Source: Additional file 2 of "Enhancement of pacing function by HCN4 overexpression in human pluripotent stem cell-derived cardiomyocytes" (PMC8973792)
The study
The authors insert human HCN4, which encodes a channel producing a pacemaker current, into the AAVS1 locus of human induced pluripotent stem cells (iPSCs). They differentiate these cells into cardiomyocytes and test in vitro whether HCN4 overexpression alters their spontaneous beating and their ability to pace other cardiomyocytes.

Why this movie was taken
It is part of the basic description of the engineered cardiomyocytes, here in long-term culture, on differentiation day 103. It is a single GFP-fluorescence view of living HCN4-overexpressing cells; a separate file gives a phase contrast view at the same age. Green is EGFP, made from the same CAG promoter-driven transcript as HCN4 (linked by an IRES), so it reports transgene expression; it is not a calcium or voltage sensor. No drug treatment is mentioned. No clock or scale bar is visible in the frames supplied, and the frame interval and scale of the movie are not stated.

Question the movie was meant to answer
At this age, what is the state of transgene reporter expression across the culture, and what, if anything, do the cells do during the recording?

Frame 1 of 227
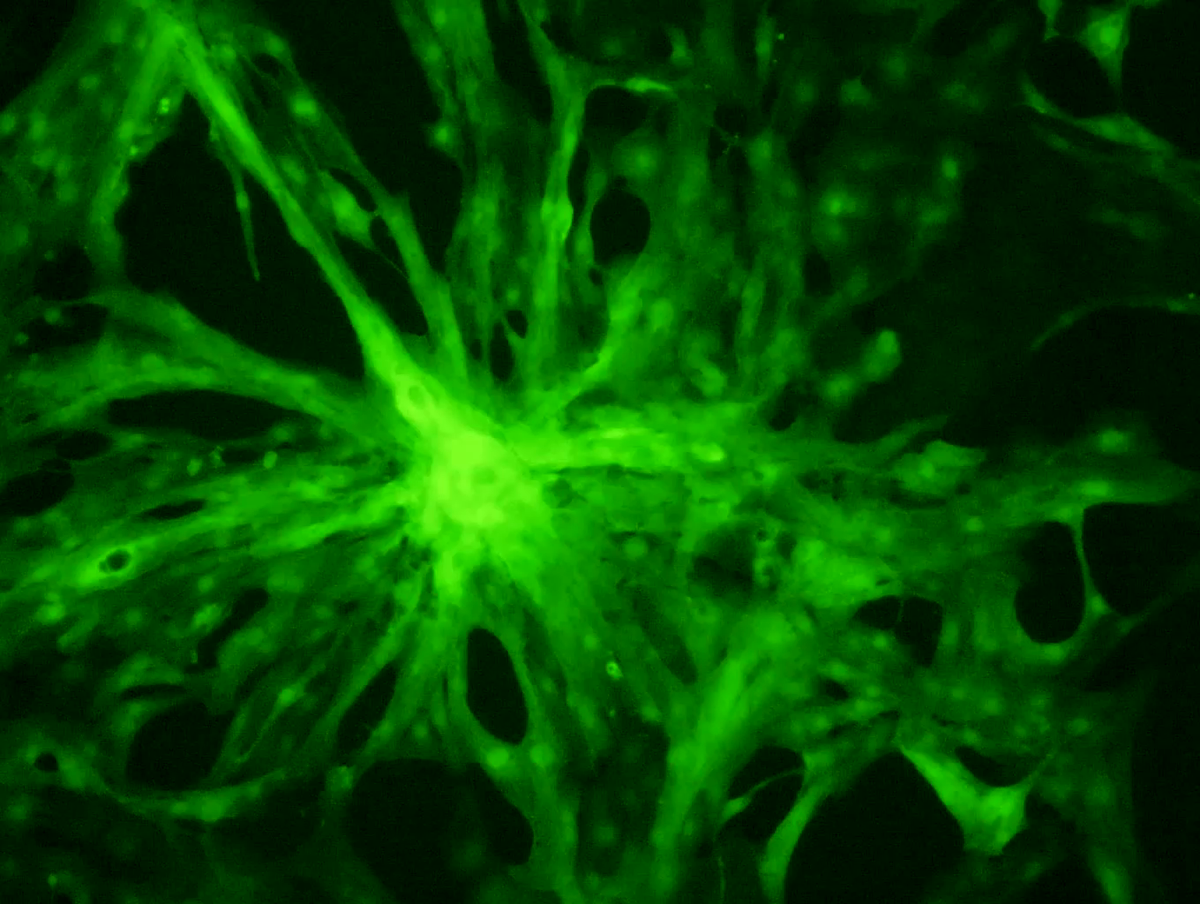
These human iPSC-derived cardiomyocytes, at differentiation day 103, carry HCN4 in the AAVS1 locus, a site generally chosen because it resists silencing. In pacemaker cells, HCN4 opens as the membrane repolarises after each beat and passes a mainly sodium inward current that drifts the voltage back toward threshold. The resulting action potential admits calcium, the sarcomeres shorten, and gap junctions pass the excitation to neighbours. EGFP comes from the same transcript as HCN4, so its signal shows that the transgene is being expressed, but not whether channels reach the membrane or conduct. Beating could appear here only as movement.

After more than three months, the reporter is still on in cells across most of the culture. The cells have joined into elongated bundles that converge on a dense central hub, leaving cell-free or non-expressing gaps between them; this layout probably reflects long-term contractile tension on the network. EGFP fills cell bodies and many rounded spots that are probably nuclei, as expected for a small, freely diffusing protein. The hub is brightest, but stacked cells would add up their signal, so it need not mean higher expression per cell. Dimmer regions may hold thinner, out-of-focus or weakly expressing cells. One frame cannot show whether the network is beating.

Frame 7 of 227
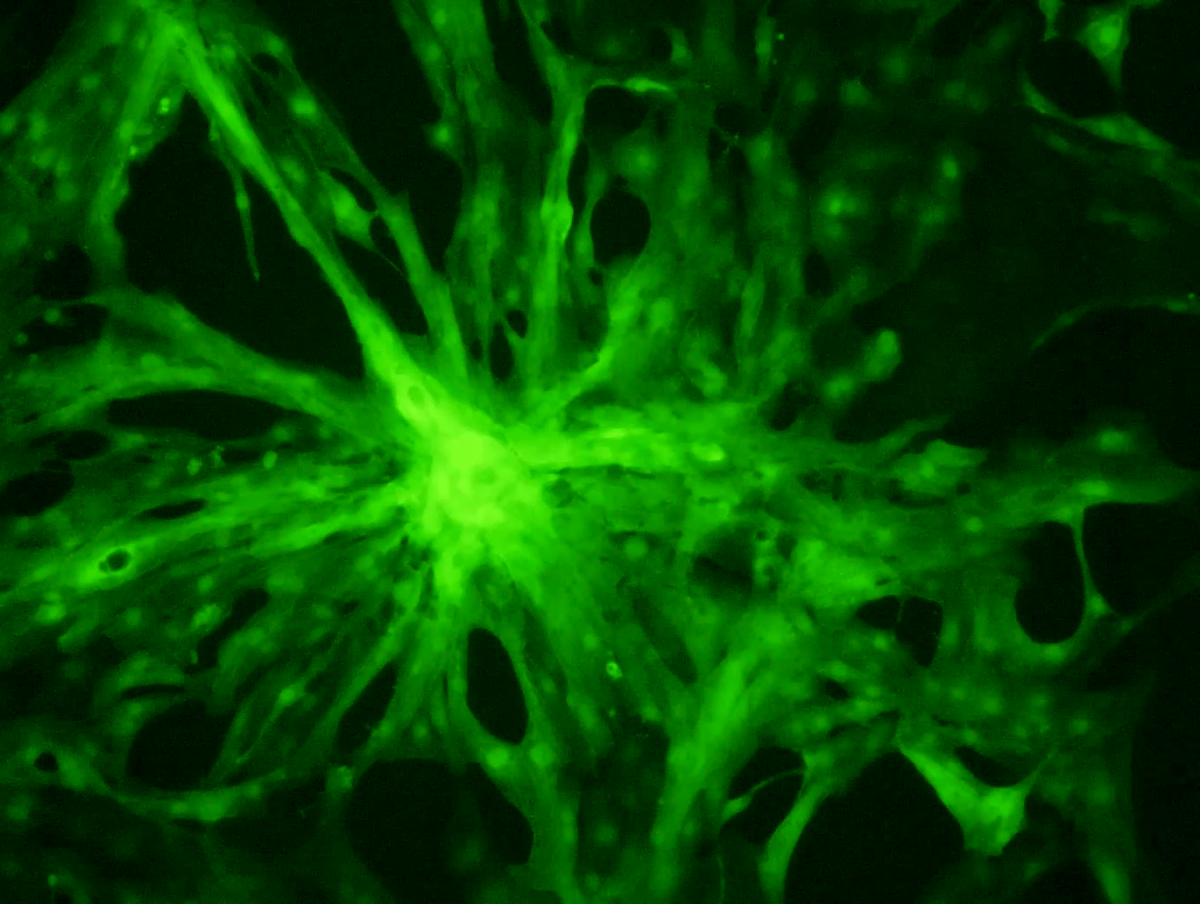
The network is mechanically quiet over this short stretch. The bundles, their junctions with the hub and the edges of the gaps between them all hold position, and no cell visibly shortens and relaxes. The loosely attached rounded cells and thin processes beside the hub, which a contracting neighbour should tug easily, also stay put.

This could be the diastolic interval between beats, when calcium has been pumped back into the sarcoplasmic reticulum and any HCN4 current would be slowly depolarising the membrane without producing force. Quiescent cells, or contractions too small to see here, would look the same. Because the frame interval is unknown, six frame steps cannot separate these possibilities.

EGFP stays steady in hub and bundles alike, as expected for a stable protein whose level turns over across hours, and it would not flicker with calcium or voltage even if the cells were firing.

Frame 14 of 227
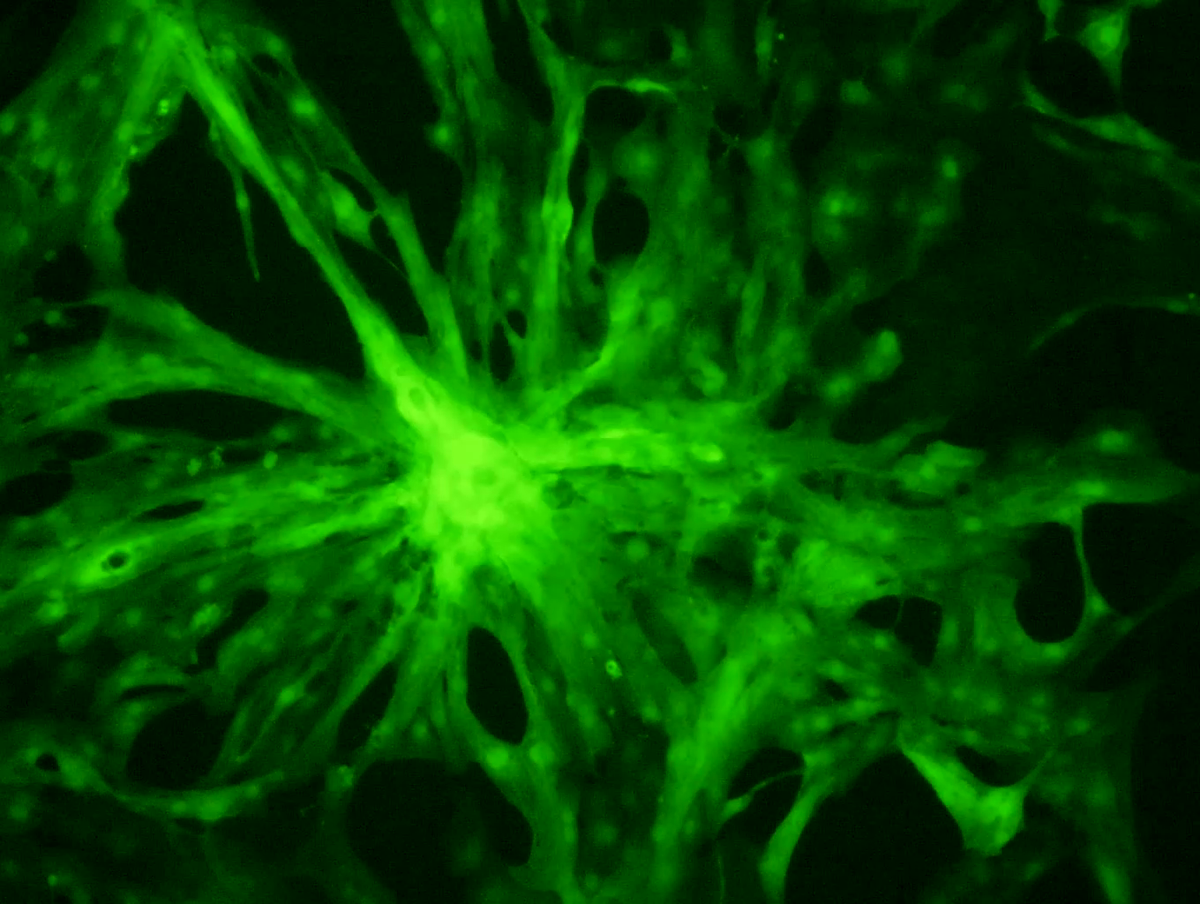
The network contracts: after holding still, cells in the hub and in bundles on several sides of it shift together by frame 14. An action potential has presumably spread through the coupled cells, letting in calcium and shortening their sarcomeres, so the rest before it was a pause between contractions and not lasting quiescence.

The bright cell in the thick bundle and the small rounded cell among the radiating strands are both pulled toward the hub. The layered cells beyond the end of that bundle move the other way, and the outlying bundle beyond them moves in to meet them. Neighbours moving in opposite directions cannot come from a stage shift or a focus change. It suggests several shortening regions pulling against one another, with the tissue between the bright cell and the layered cells stretched. The largest shifts are only about 0.3% of the field width, as expected of cells held by adhesions.

EGFP does not brighten with the contraction, and the motion does not show whether HCN4 current triggered it.

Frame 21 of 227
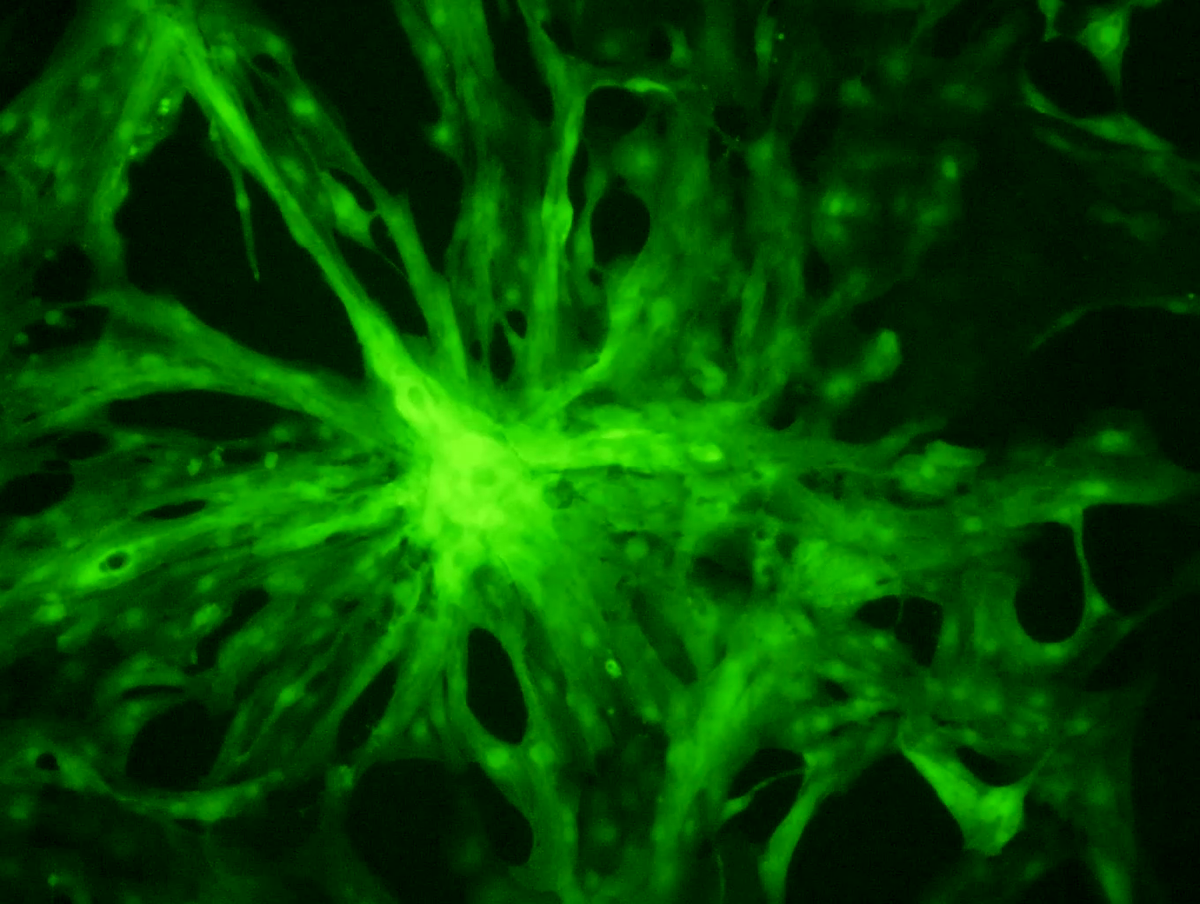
The contraction develops, but its regions are out of step. By frame 21 the bright cell in the thick bundle has been drawn about twice as far toward the hub as when the beat began, leaving the bundle about 1% shorter, and the small rounded cell among the strands is also pulled farther in. Meanwhile the layered cells beyond the bundle have started to slide back from their outward excursion.

The stretch around the layered cells therefore seems to shorten first, with the thick bundle still gaining force as that stretch gives way. The cause could be a slight delay in excitation, slower calcium release or a stiffer load on the bundle; motion alone cannot separate these. In other human iPSC-cardiomyocyte sheets, contraction waves also started from multiple sites while excitation travelled in one direction (PMC7511828), so uneven timing of force does not require broken electrical coupling.

EGFP holds steady through the shortening, as expected of an expression reporter.

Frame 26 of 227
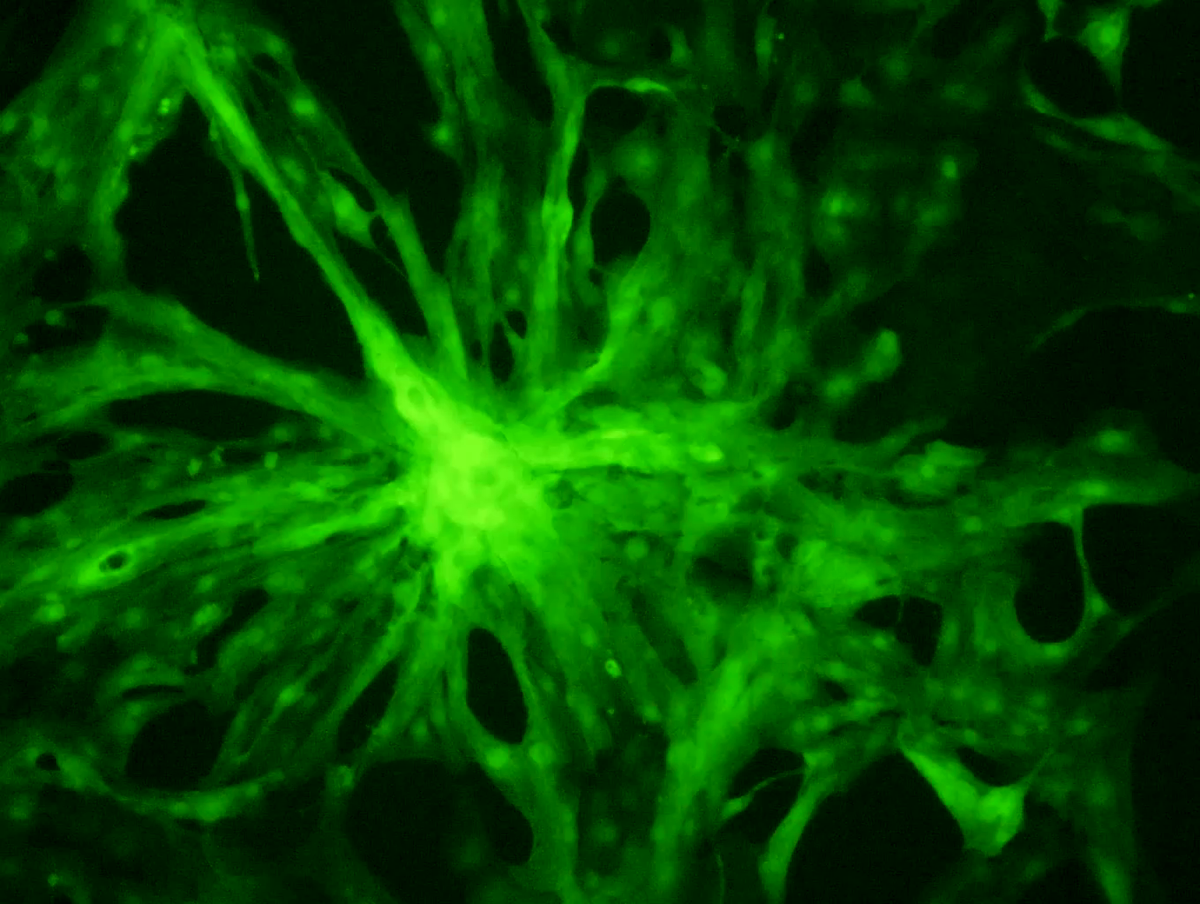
The network did not visibly change and remains shortened. The bright cell in the thick bundle and the small rounded cell among the strands are still displaced toward the hub, and the layered cells are still shifted outward, so relaxation has not yet become visible.

Actin and myosin are presumably still engaged while calcium remains raised. The recording holds a single camera image over these frames, however, so the stillness does not measure how long force is sustained.

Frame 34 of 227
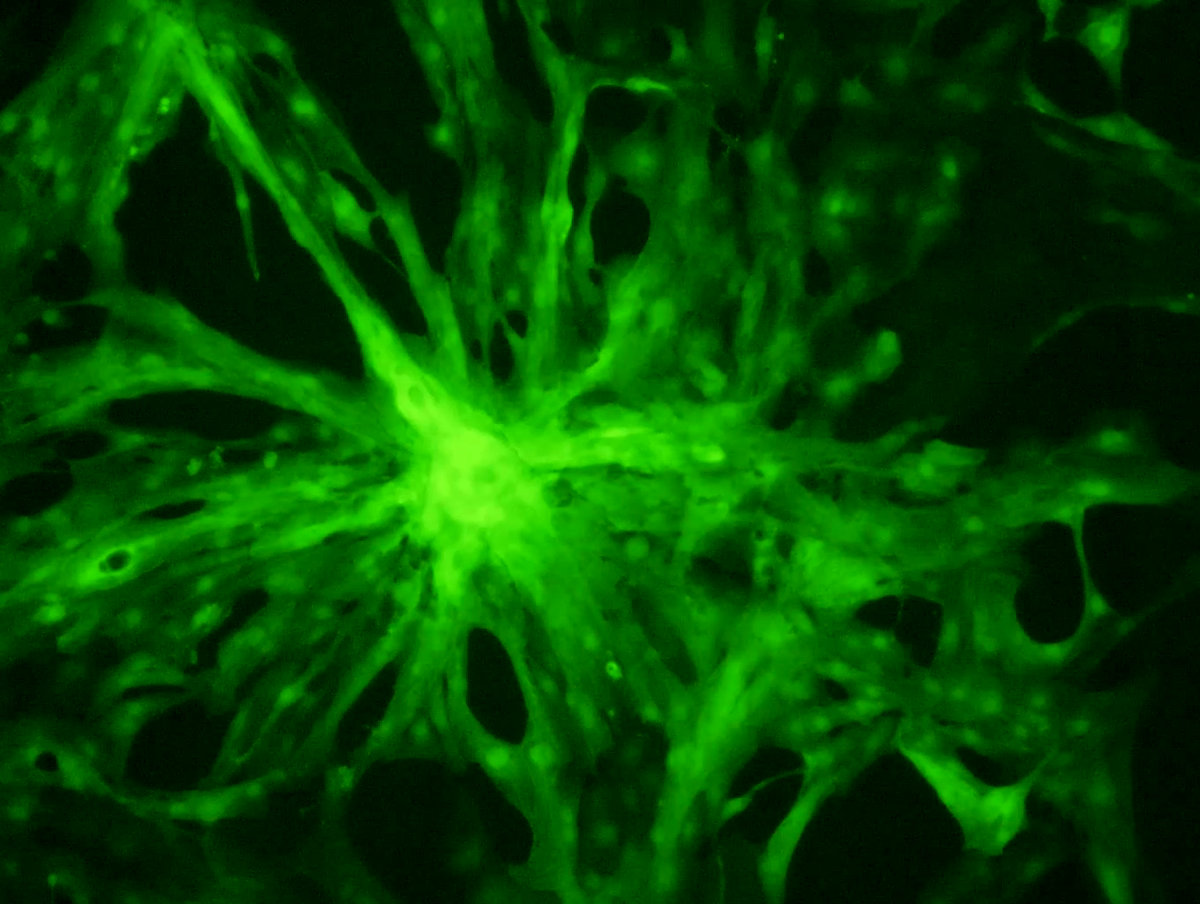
The network relaxes, and its regions let go at different times. By frame 27 the layered cells are already back near their resting place while the bright cell in the thick bundle reaches its farthest pull toward the hub. By frame 34 that cell and the small rounded cell among the strands have almost returned.

Relaxation of this kind follows when calcium is pumped back into the sarcoplasmic reticulum and extruded from the cell, so cross-bridges detach and stretched adhesions and neighbours restore resting length. Two places swing past rest: the hub shifts opposite to its earlier displacement, and the layered cells cross over toward the hub. Elastic recoil could do this, or neighbours that are still shortened could be pulling on cells that have already relaxed; the second fits the staggered timing.

EGFP is unchanged, so the cycle appears as movement alone.

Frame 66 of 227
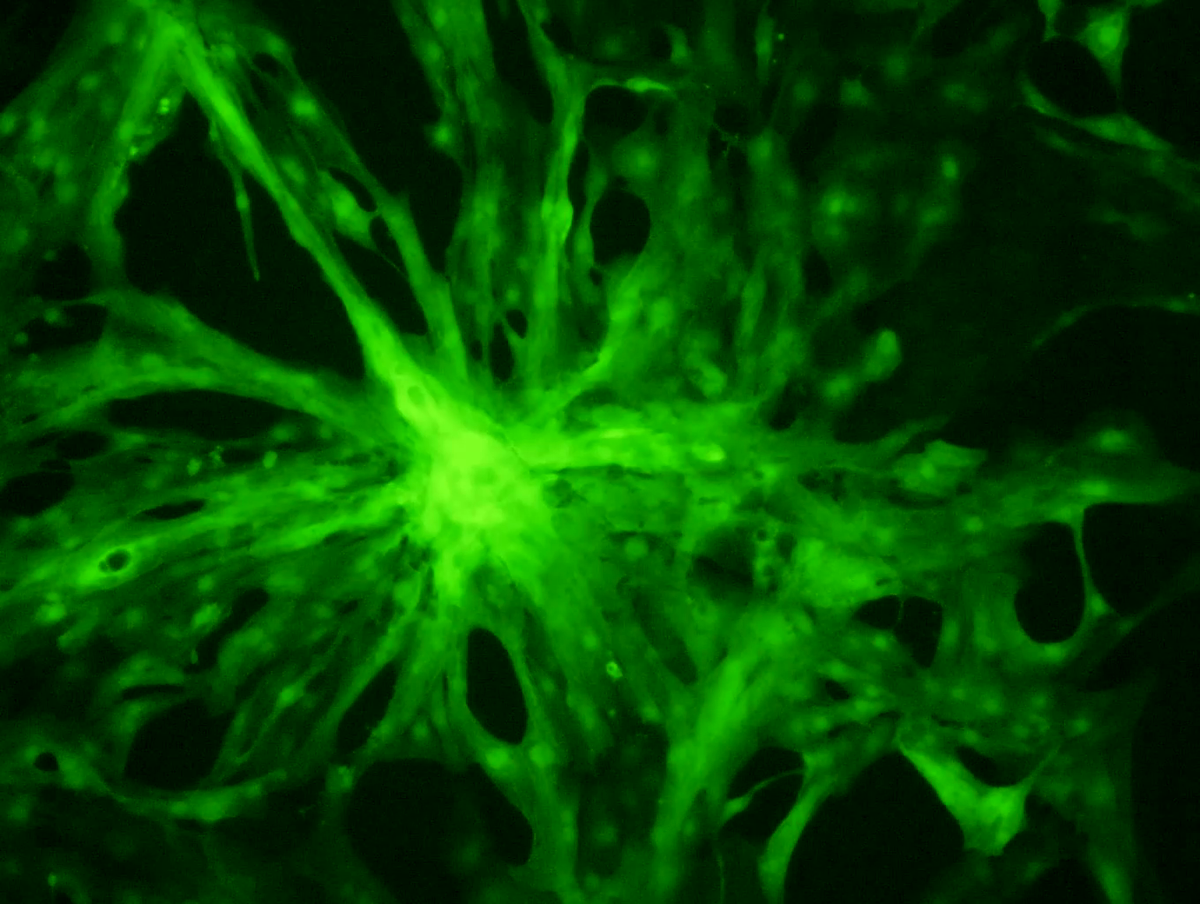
The network finishes relaxing and then rests. The last displacements, in the hub and the layered cells, fade over the first dozen frames; after that the bright cell in the thick bundle, the small rounded cell and the layered cells all sit where they were before the contraction. Return to the same positions shows an elastic cycle, with no bundle detaching or permanently remodelling.

This pause of about 20 frames is mechanical diastole. Calcium is presumably low and the myofilaments disengaged. If the HCN4 channels are working, it is now that their inward current would help depolarise the membrane toward the next action potential, but neither current nor voltage is visible here. From first movement to full return the contraction took about 26 to 32 frames, so this network spends longer moving and relaxing than the abrupt onset alone would suggest.

Reporter expression is steady.

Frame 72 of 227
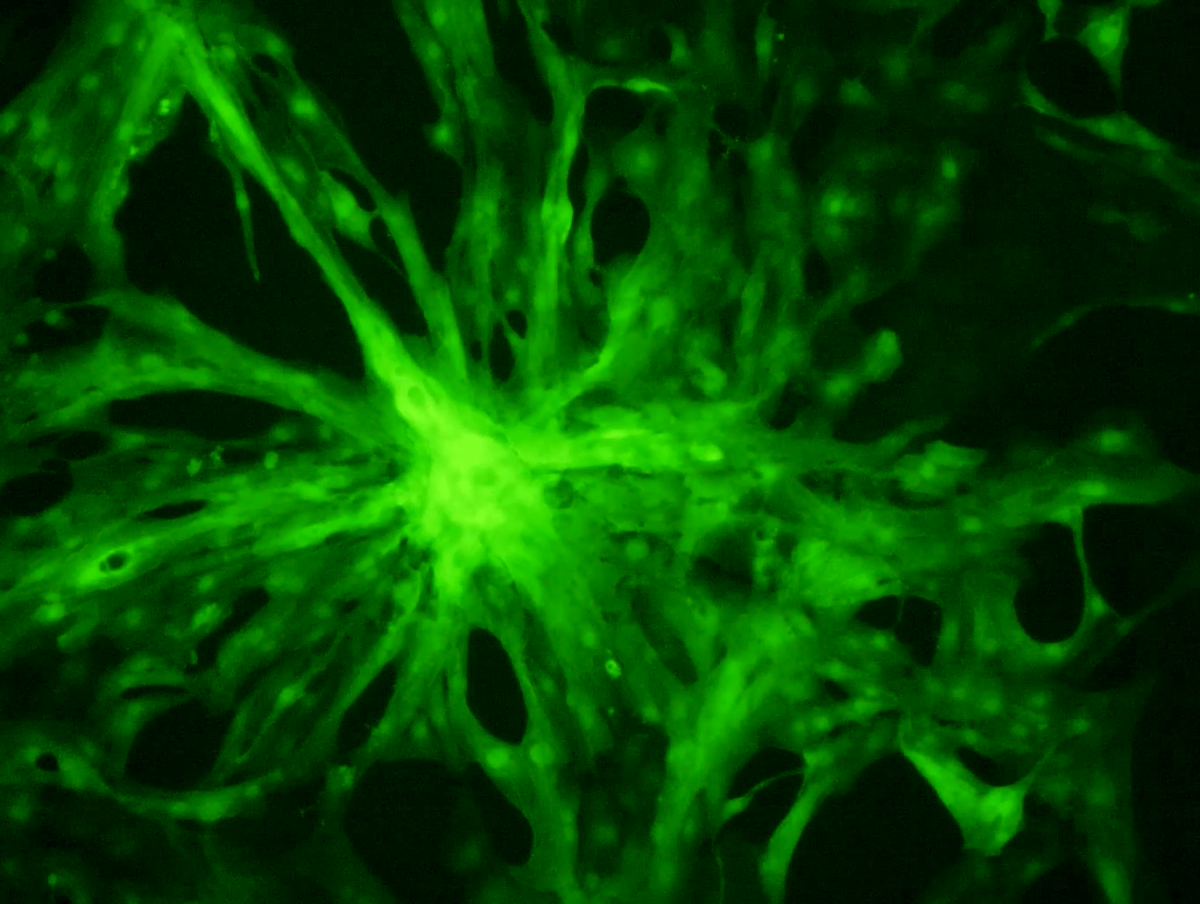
The network contracts a second time. It is still at rest at frame 66; one frame later the hub and bundles have shifted, and by frame 72 the bright cell in the thick bundle has been drawn farther toward the hub and the small rounded cell among the strands has followed. This onset comes 53 frames after the first.

The layered cells again jump outward first, toward the outlying bundle, and then begin to slide back while the thick bundle keeps shortening. Nearly the same pattern of displacement across the field means the same cells pull in the same order on each beat, as expected if excitation repeats its route through a stable, coupled network. The initiating site cannot be picked out, because each new image captures movement already under way in many places.

Spontaneous beating fits pacemaking cells, but iPSC-cardiomyocytes without the transgene also beat spontaneously, so it does not by itself reveal HCN4 current. EGFP stays steady.

